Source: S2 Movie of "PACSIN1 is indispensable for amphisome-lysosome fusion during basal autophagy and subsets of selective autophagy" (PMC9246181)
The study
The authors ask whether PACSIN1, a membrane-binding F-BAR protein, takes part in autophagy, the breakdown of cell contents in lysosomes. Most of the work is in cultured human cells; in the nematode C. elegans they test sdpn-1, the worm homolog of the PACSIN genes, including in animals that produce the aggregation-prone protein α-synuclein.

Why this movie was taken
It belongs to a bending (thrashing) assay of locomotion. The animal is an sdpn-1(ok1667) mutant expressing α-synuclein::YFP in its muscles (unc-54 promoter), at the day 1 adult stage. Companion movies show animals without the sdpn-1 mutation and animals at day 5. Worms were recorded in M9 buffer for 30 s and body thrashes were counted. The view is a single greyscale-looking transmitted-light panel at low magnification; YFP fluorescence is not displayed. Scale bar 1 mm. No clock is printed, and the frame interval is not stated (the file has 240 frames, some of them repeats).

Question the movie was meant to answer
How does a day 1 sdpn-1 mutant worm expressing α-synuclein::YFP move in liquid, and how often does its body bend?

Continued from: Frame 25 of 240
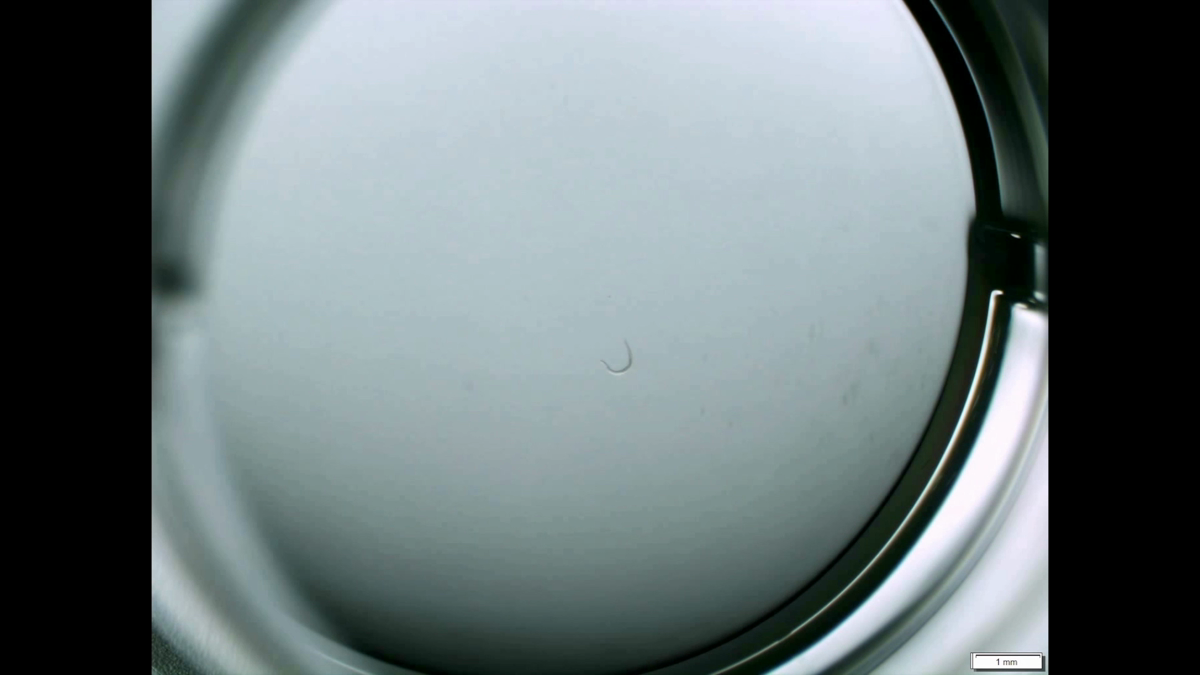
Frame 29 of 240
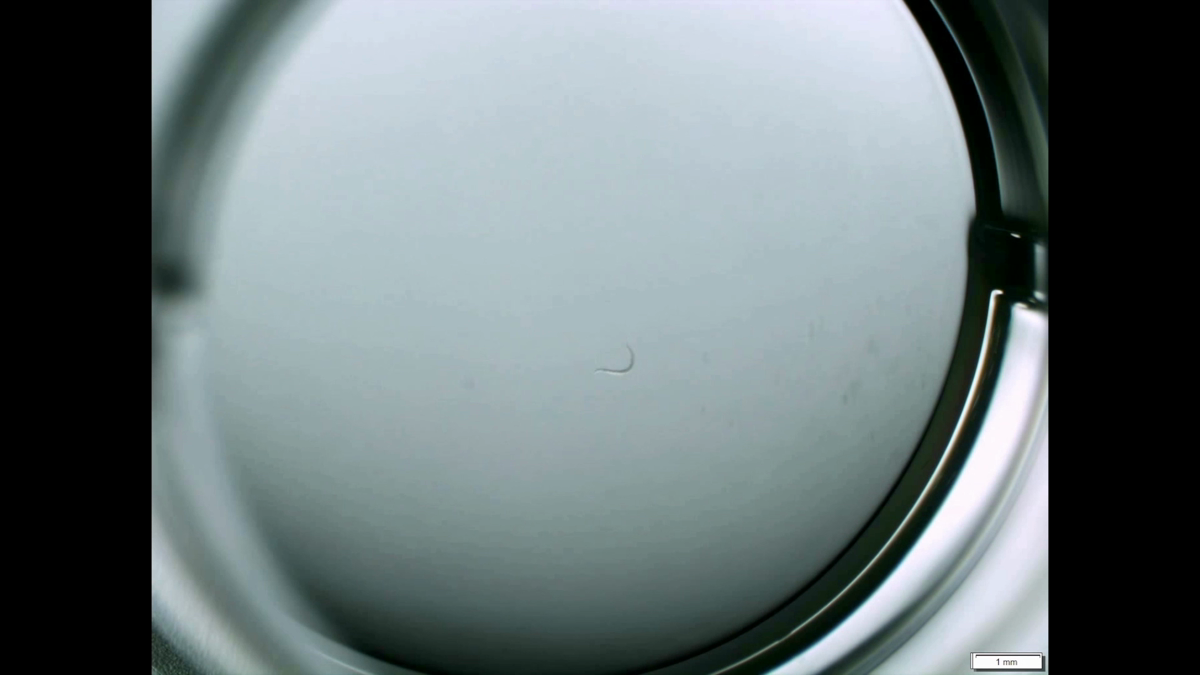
The worm leaves the deep C and begins the next stroke. Its lower half straightens and the tip swings outward with a slight opposite hook, while the old bend moves into the upper half. Muscle on the inside of the C is probably relaxing first near the lower end, as the opposing strips start to be recruited there. This is the same sequence as at frame 19, so the lower end still fits a head in forward swimming. The bend has not yet reversed along the body, so no thrash is added.

The change appears between frames 28 and 29, after frame 28 still matched frame 25 exactly. Still runs now begin at frames 1, 12 and 24, which strengthens the case for regular repeats in the file over pauses by the worm. The ordered restart shows coordination persisting at day 1 despite α-synuclein and sdpn-1 loss, but does not reveal its rate.

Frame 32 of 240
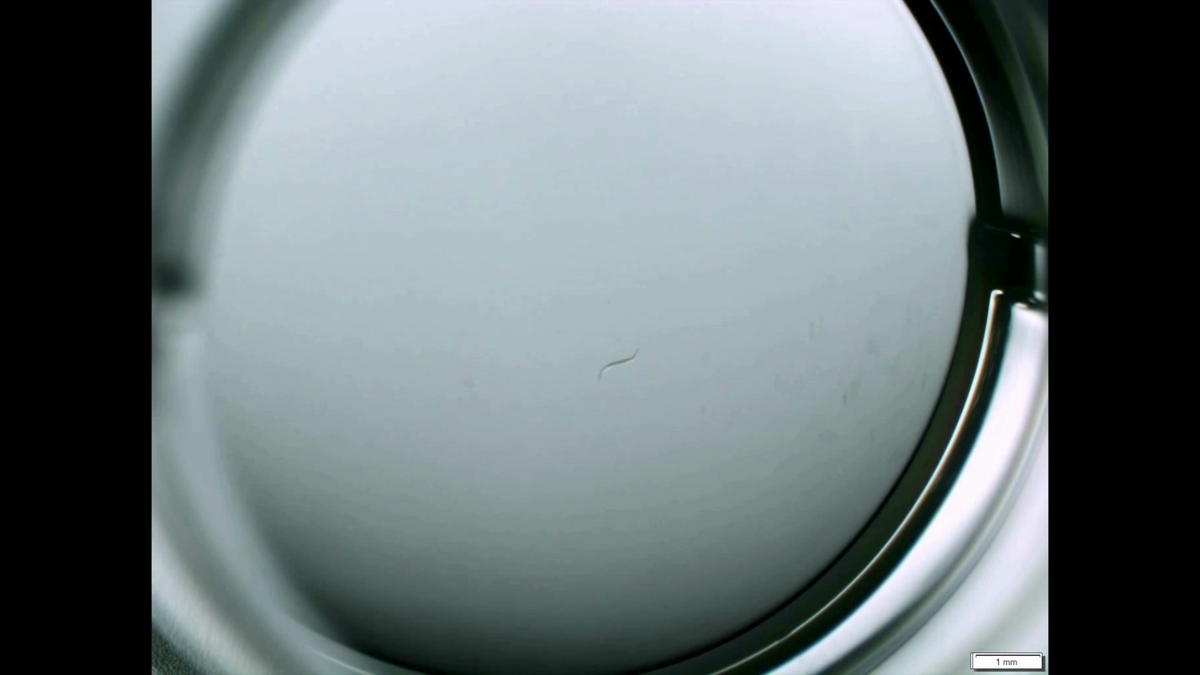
The worm carries the stroke begun at frame 29 through to an S. The new bend at its lower end deepens from a slight hook into a clear opposite curve, while the old bend shrinks into the upper tip and mid-body becomes nearly straight. Opposite muscle strips are therefore probably shortened at the two ends, with activity changing sides in between. Relaxation of the old bend and growth of the new one overlap, as expected if neighbouring segments switch in sequence, and the wave again starts at the lower end, the likely head. The new bend has not yet reached mid-body, so the reversal is incomplete.

The worm keeps exactly the same shape in frames 31 and 32, as in the pairs 7–8 and 19–20. These matches recur every twelve frames, which a swimming animal would be unlikely to produce by chance, so a repeating pattern in the file now looks much likelier than pauses. The α-synuclein-expressing mutant still coordinates its strokes, but its thrash rate remains unmeasured.

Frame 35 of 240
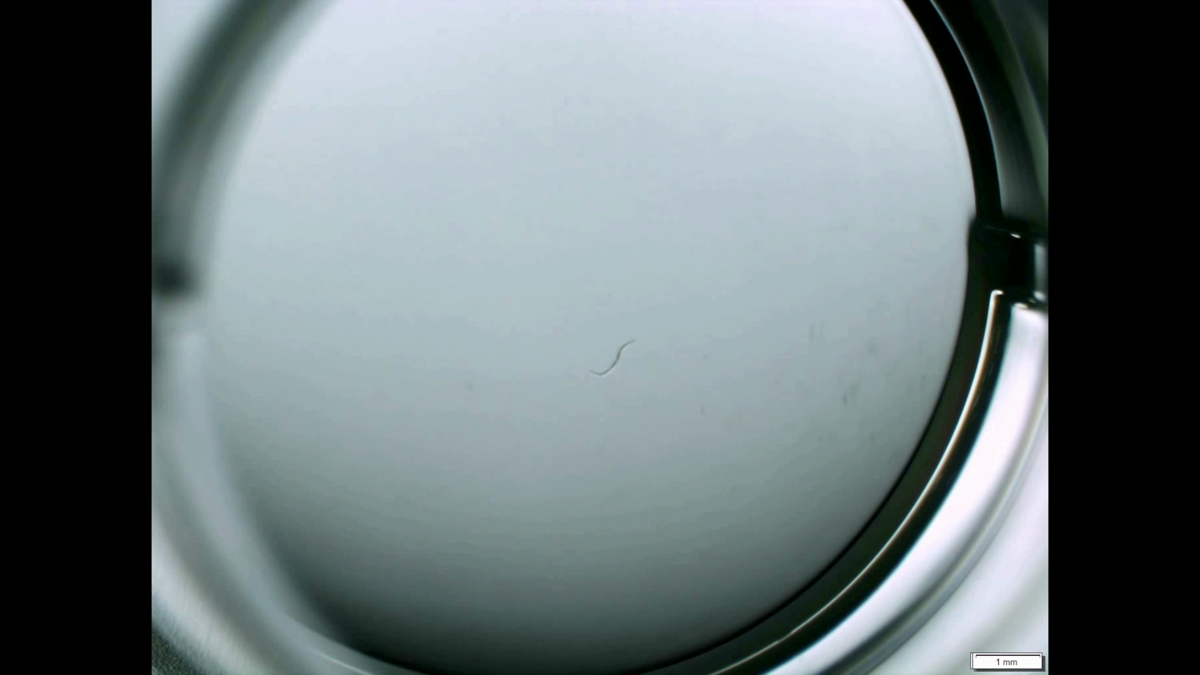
The worm completes the reversal begun at frame 29 and moves straight into the next stroke. The bend that formed at its lower end reaches mid-body as the upper tip loses its old hook, making a single arc at frame 33. The bend then passes into the upper half while an opposite hook appears at the lower tip and deepens, so by frame 35 the body is the mirror image of the S at frame 32.

The motor circuit is probably starting the next contraction near the lower end before the previous one has left the body, with opposing muscle strips active in different segments at once. The direction again fits a head at the lower end in forward swimming.

This half-cycle advances smoothly at every frame, with no hold or obvious jump, so it is a cleaner view of coordination than the earlier strokes. Despite α-synuclein and sdpn-1 loss, the wave travels the whole body at day 1, but its rate still needs a trustworthy time base.

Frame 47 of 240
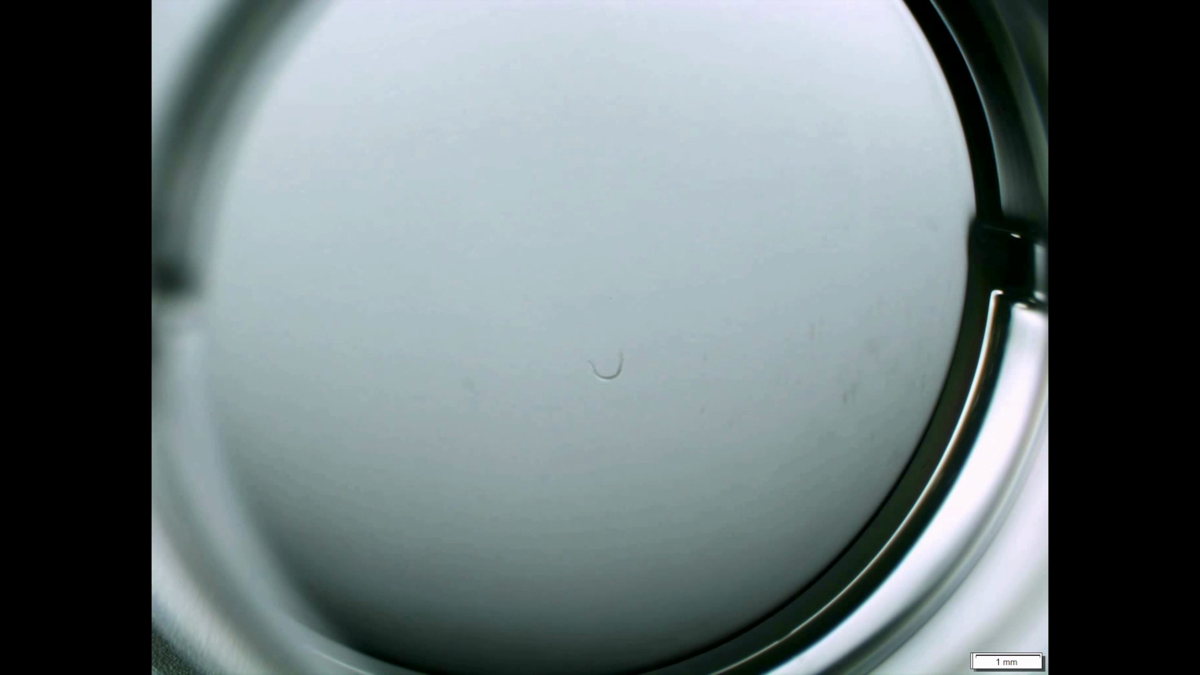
The worm goes through at least one full undulation cycle and continues into the next bend. By frame 37 its S has flipped to the mirror image, a half-cycle not shown stroke by stroke. The bend at its lower end then deepens, passes into the upper half by frame 43, and meets a new opposite bend from the lower tip. By frame 45 the S of frame 35 is back, and by frame 47 the new bend fills mid-body as a deep U. Motor neurons are probably still switching opposing muscle strips in sequence from the likely head end.

The worm's shape is identical in frames 37 and 39, where the twelve-frame pattern predicts a hold, so copied frames are now the strong reading.

If 240 frames span 30 s and repeats stand in for skipped frames, one cycle in ten frames is about 0.8 per second. Hidden cycles could raise that, so slowing by α-synuclein or sdpn-1 loss cannot be inferred. The U shows that strong bending persists at day 1.

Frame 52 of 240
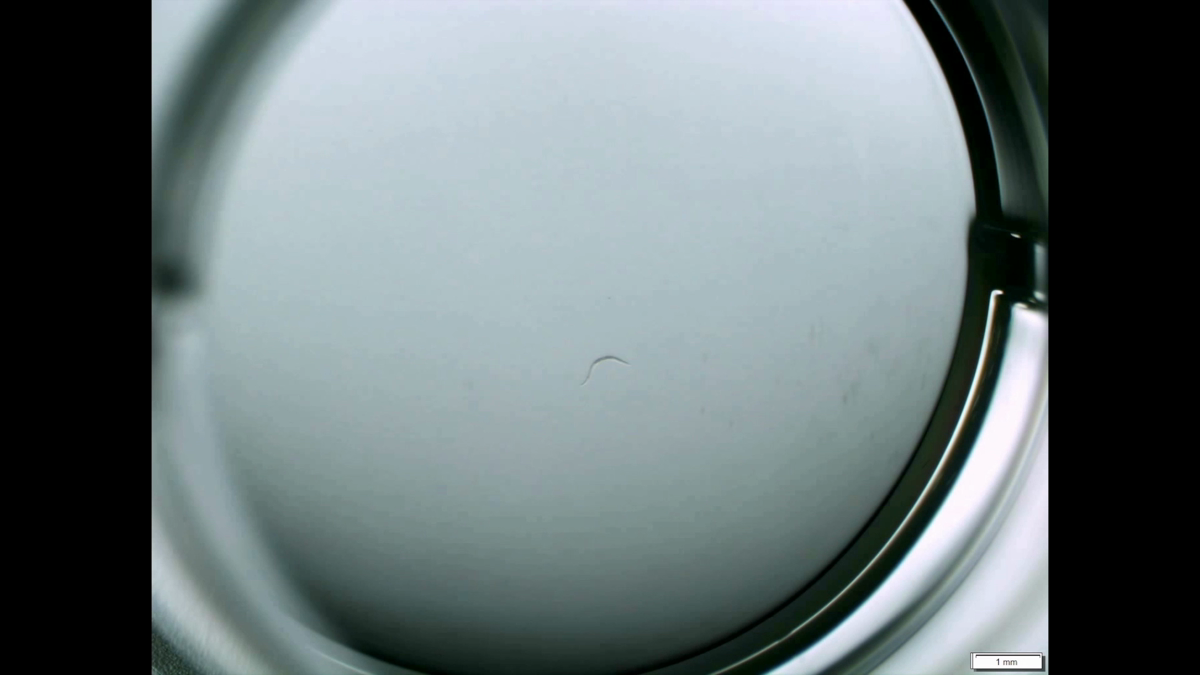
The worm reverses its bend between frames 47 and 48. The deep U gives way to an arch of opposite curvature, so the muscle strips shortened at mid-body have relaxed and the opposing strips have contracted. A slight opposite bend at the lower-left tip means the two sides are active in different segments. It could be a new bend starting or the old one leaving, because the intermediate shapes are absent and the likely head cannot be followed through the jump.

The worm then keeps exactly the same shape through frame 52. A jump followed by a hold again falls on the twelve-frame beat, so missing and copied frames explain this better than a motor circuit stalling. If the repeats replace about five lost frames, one half-cycle in that gap agrees with the earlier ten-frame cycle, though extra full cycles could be hidden.

The strong reversal shows that both sides still contract at day 1, without measuring any effect of α-synuclein or sdpn-1 loss.

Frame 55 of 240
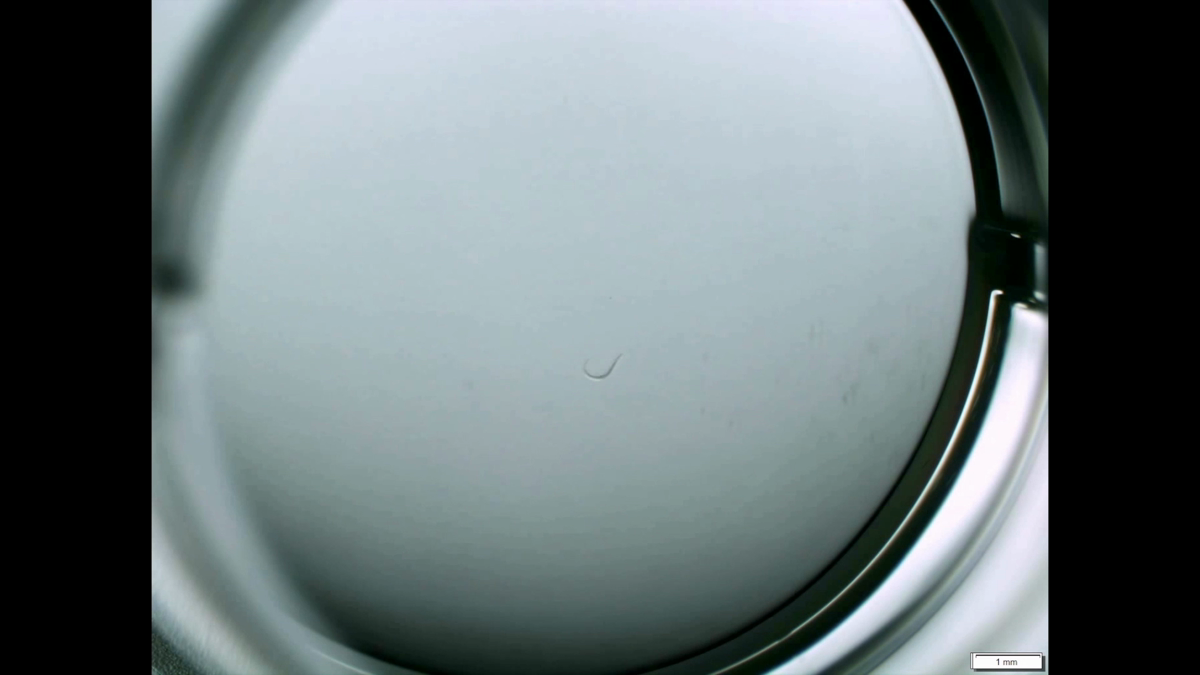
The worm makes a complete reversal of its mid-body bend, and this time every step is visible. It also curls its leading end tighter than in any earlier stroke. The slight opposite bend at the lower-left tip deepens into a hook, giving an S at frame 53. It then spreads toward mid-body as the old arch shrinks into the other end, and by frame 55 it is a deep U with the far end nearly straight. The body is turned through about 215° on that side, against about 150° in the deepest earlier C. Motor neurons are probably recruiting the opposing muscle strips in sequence from that tip while the first side relaxes.

This settles the doubt left at frame 52: the tip bend was a new one starting, not the old one leaving. The wave again begins at the lower end, so it still fits a head there in forward swimming. So tight a bend near the probable head may be the start of a steering movement, but one stroke cannot show that.

The wave advances a little more slowly than in the earlier strokes, close to the ten frames per cycle estimated at frame 47, or about 0.8 per second at the assumed 30 s span. The stroke is also deeper, so this need not be weakness. The mutant still bends fully and in order at day 1.

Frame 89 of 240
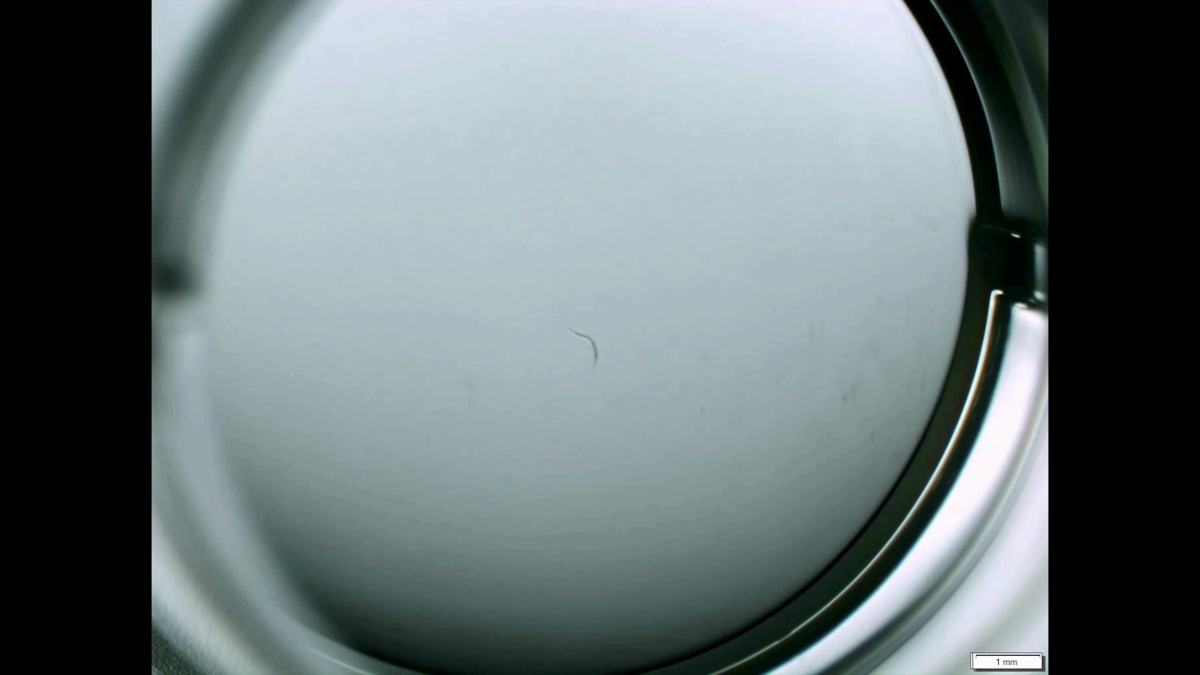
The worm turns. Between frames 55 and 71 its leading end makes two deep, slow bends to the same side and sweeps from the lower left, through the left, to the upper left, so the body axis rotates by roughly 80°. The bend opposite to these stays shallow, which is how an undulating worm steers: motor neurons probably drive the muscle strips on one side harder or for longer in successive strokes, with the rhythm still running underneath.

Both tips can be followed through the turn, and the wave keeps starting at the same one. By frame 70 that end is uppermost and the bends pass from it down the body, again in frames 77 to 83 and 88 to 89. The head is therefore probably now at the upper end and the worm is still swimming forward; nothing shown requires a reversal.

The wave slows during the turn, to about ten frames per cycle, and then quickens to about seven as the bends return to alternating arches and S shapes of moderate depth. The worm has moved about 0.4 mm, first leftward and then upward, following its head. Deep one-sided bending that ends when the turn ends looks like steering, not one-sided weakness, and gives no sign of an α-synuclein or sdpn-1 defect.

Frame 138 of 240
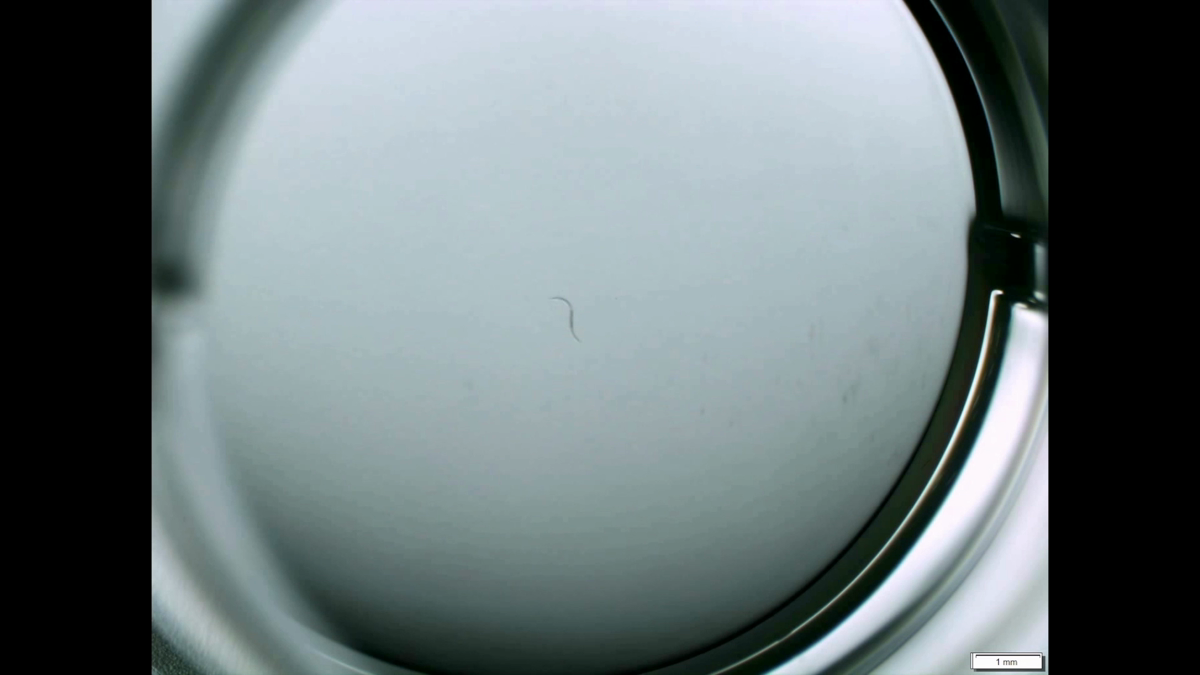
The worm is still thrashing with both muscle sides working in order, now on a steady heading, and it shows no sign of tiring. A bend sits in the lower half at frame 127, an opposite hook appears at the upper tip by 129, and that hook has become a strong arch in the upper half by 131. The same order repeats from 137 to 138, where the upper bend deepens as the old one fades into the lower tip. Motor neurons are probably still recruiting the opposing strips in sequence from the upper end, which has led since the turn.

Since frame 89 the animal has advanced about half a millimetre toward that end, opposite to the wave, while its axis wavers by only about 15° either way around the same heading. Steady progress behind the end that starts the wave supports a head there in forward swimming, though drift could contribute.

The deepest bend of this stretch, at frame 114, is to the side opposite the turning bends, so both sides can still contract strongly. The cycle takes about seven frames, as before the turn. The sudden flip at 132, followed by a hold, falls on the twelve-frame beat, so absolute rate and any effect of sdpn-1 loss remain unresolved.

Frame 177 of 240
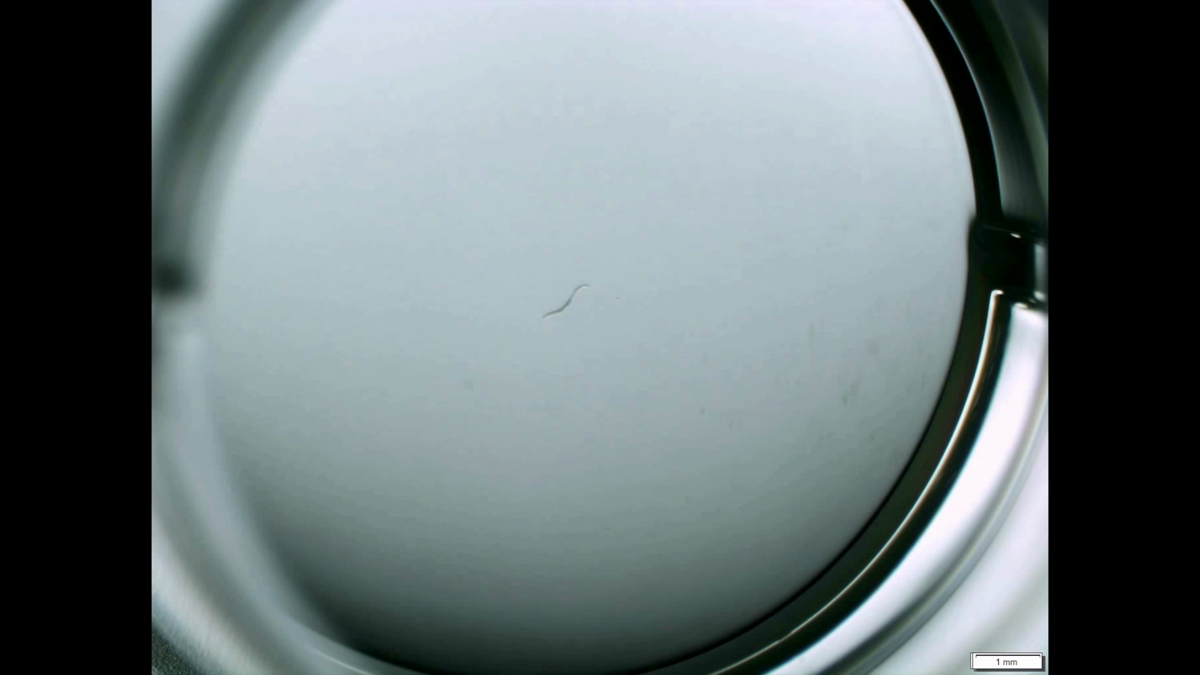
The worm turns again, this time by bending its body into an almost closed ring. A hook at the upper, leading tip at frame 163 grows into a C over 165 to 167, until the body is turned through about 270° on one side and its ends nearly meet. The bend then passes toward the lower end as the leading end straightens and sweeps round to the right. A shallow opposite bend follows at mid-body, and by 177 a new bend to the turning side has begun at the leading tip.

The ring needs strong, sustained shortening of the muscle strips on one side. The wave almost stops while it closes, advancing less than 20° of a cycle per frame instead of the usual 50° or so. The body axis rotates by about 70°, in the same sense and with bending on the same side as in the turn before frame 71, so this is very probably a second steering turn. It resembles the omega turns of crawling worms, which usually bend ventrally (PMC5030097), but this view does not show which side is ventral.

The deep opposite C at 156 to 160 argues against weakness of the other side. The unchanged ring in 168 and 169 falls on the twelve-frame beat, so that part is not evidence of stalled coiling. Coordination resumes at once, and any sdpn-1 effect remains unmeasured.

